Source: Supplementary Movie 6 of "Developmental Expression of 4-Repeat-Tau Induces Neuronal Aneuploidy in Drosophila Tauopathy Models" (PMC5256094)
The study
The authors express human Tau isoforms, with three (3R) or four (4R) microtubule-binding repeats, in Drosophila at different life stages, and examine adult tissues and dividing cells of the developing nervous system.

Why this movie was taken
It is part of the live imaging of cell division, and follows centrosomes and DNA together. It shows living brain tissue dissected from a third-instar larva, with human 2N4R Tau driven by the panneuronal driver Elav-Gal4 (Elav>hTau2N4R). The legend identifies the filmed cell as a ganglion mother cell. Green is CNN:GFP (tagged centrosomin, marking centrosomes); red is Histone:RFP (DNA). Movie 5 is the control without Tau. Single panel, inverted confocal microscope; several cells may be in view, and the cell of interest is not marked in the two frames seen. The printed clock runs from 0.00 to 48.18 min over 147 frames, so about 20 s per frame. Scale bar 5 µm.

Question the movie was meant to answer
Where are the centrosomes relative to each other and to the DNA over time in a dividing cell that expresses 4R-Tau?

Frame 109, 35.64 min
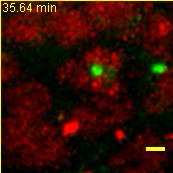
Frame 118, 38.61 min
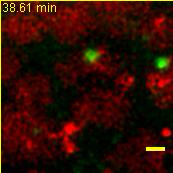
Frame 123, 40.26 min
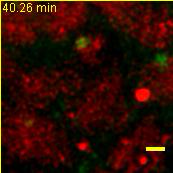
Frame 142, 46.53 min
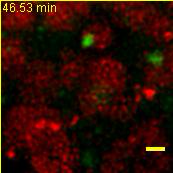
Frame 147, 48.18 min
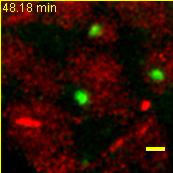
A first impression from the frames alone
Chromatin splits soon after the poles were last seen close, and only one small daughter nucleus is found. Frames: the foci are about 3.5 µm apart at 35.64 min, one then disappears, and by about 38 min chromatin divides. A small mass follows the visible centrosome outward and becomes a diffuse nucleus about 6-7 µm across; the opposite clump fades within a minute. The control gives two bright, equal sets. Inference: a bipolar spindle may have formed obliquely in depth, or the cell may have left mitosis by slippage with a poor spindle, giving unequal DNA content. This is a possible route from Tau to aneuploidy, but the missing set may only be out of focus.

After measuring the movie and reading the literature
Missing sister chromosomes probably just left the focal plane
In one filmed fly brain cell expressing human Tau, the chromosomes split into two sets of roughly similar size for two frames before one set dropped out of view as focus changed, so the single small nucleus that remains is not evidence that DNA was shared unequally.

The test that would decide this, a z-stack containing both daughters, does not exist, and everything below rests on one cell. When focus recovered, no compact sister nucleus reappeared where the second clump had been. That leaves unequal division possible, but not shown.

The first reader saw a chromosome rosette divide soon after its two centrosomes were last seen close together, and then found only one small nucleus. The split is real. Two centrosomin spots are visible at frame 107; the second becomes a shoulder at 109 and cannot be distinguished after about 112. Chromatin opens at 116 and lies in two opposed masses at 117-118, the upper one led by a centrosome. That mass becomes a diffuse nucleus about 25 pixels across. The other is nearly gone by 120.

While both masses were visible they were broadly similar: nearly the same signal in equal circles in both frames, and threshold ratios of 1.1 to 1.8. The single control division, described as equal, gives 1.5 to 2.8 by the same threshold method early on and becomes similar later. One optical section therefore cannot weigh chromosome sets here. Against my reading, the visible daughter holds about 30% of the rosette signal, against about 45% in the control.

Focus changed at the critical moment. An unrelated centrosome lost about a third of its signal in the same frame in which the clump lost about two fifths. The upper centrosome stayed bright three frames longer, so a tilted division axis is needed as well. A two-way anaphase tilted in depth is my preferred account (about 0.65); the tilt and the second pole are inferred.

A neuroblast division would also leave one small nucleus that hardly grows (PMC8491657), which fits the lack of growth here. The legend, however, calls it a ganglion mother cell. A nucleus and centrosome that brighten near the centre late in the movie could be the returning sister or a neighbour drifting upward; my tracking cannot separate them.

The paper's figure of this movie stops at 24.42 min, before the exit. It already reports unequal, asynchronous anaphase in other cells and aneuploidy. Tau-induced monopolarity and mis-segregation after transient monopolarity were in print before it. What remains new is one undiscussed exit with a missing sister, best explained by loss from the plane.

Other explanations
1. Size-asymmetric neuroblast division (compatible with the above; about 0.3 that the cell is a neuroblast). For: rosette about 39 px, about 11 µm by the bar; Elav-Gal4 is active in neuroblasts; the visible nucleus does not enlarge over about 8 min while both control daughters grow from 20-22 to 31 px; GMC nuclei are reported to stay about constant. Against: legend says ganglion mother cell; control cell equally large by a possibly wrong bar; an off-centre section looks small; no identity marker.
2. Unequal segregation after recovery of the spindle (about 0.2). For: other cells in the paper, aneuploidy, 30% against 45% signal, no return of a sister. Against: similar masses in circles; the same method calls a control unequal.
3. Slippage without a bipolar spindle (about 0.05). For: poles not seen far apart just before. Against: opposed separation within about 1 min led by a centrosome. No cyclin B or checkpoint marker.
4. The focus at (88,95), frames 142-147, and the brightening central nucleus are the sister returning (about 0.25, also compatible with the best account). For: central brightness rises from 43-56 (127-129) to 84-93 (139-147), at the mitotic cell's former place. Against: a neighbour below the rosette can be followed upward into that place (kymograph; track). That track is weak: its region merges adjacent nuclei. Unresolved.

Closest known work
Nearest: PMC5256094 (source, opened): unequal and asynchronous segregation, delay after spindle collapse, 55% aneuploid spreads with 4R-Tau. Left as new: only the undiscussed exit of this one cell, which does not show unequal content. PMC4833329 (opened, passages): Tau excess gives monopolar spindles through Klp61F inhibition and aneuploidy; monopolar neuroblasts in fixed tissue; it searched serial sections for the second pole, the control missing here. PMC3509025 (opened, passages; review): transient near-monopolarity followed by bipolar anaphase mis-segregates chromosomes; not fly Tau. PMC8491657 (opened, passages): normal neuroblast division gives nuclei differing more than 30-fold in volume, with a GMC nucleus that hardly grows; a non-Tau explanation. Searches 27-30, 35, 36 gave nothing closer.

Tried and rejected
Splice or jump: none. Second pole at the clump: none above null boxes. Return of the sister at the clump's place after focus recovers: not found, which counts against my reading. Late central nucleus as the sister: neither shown nor excluded; segmentation merges neighbours. Daughter/rosette signal (30% against 45%): not proof, because of section, focus and a contaminating nucleus. µm values: Movies 5 and 6 share the bar and large-looking cells, so comparisons are in pixels; bar error is suspected, not shown.

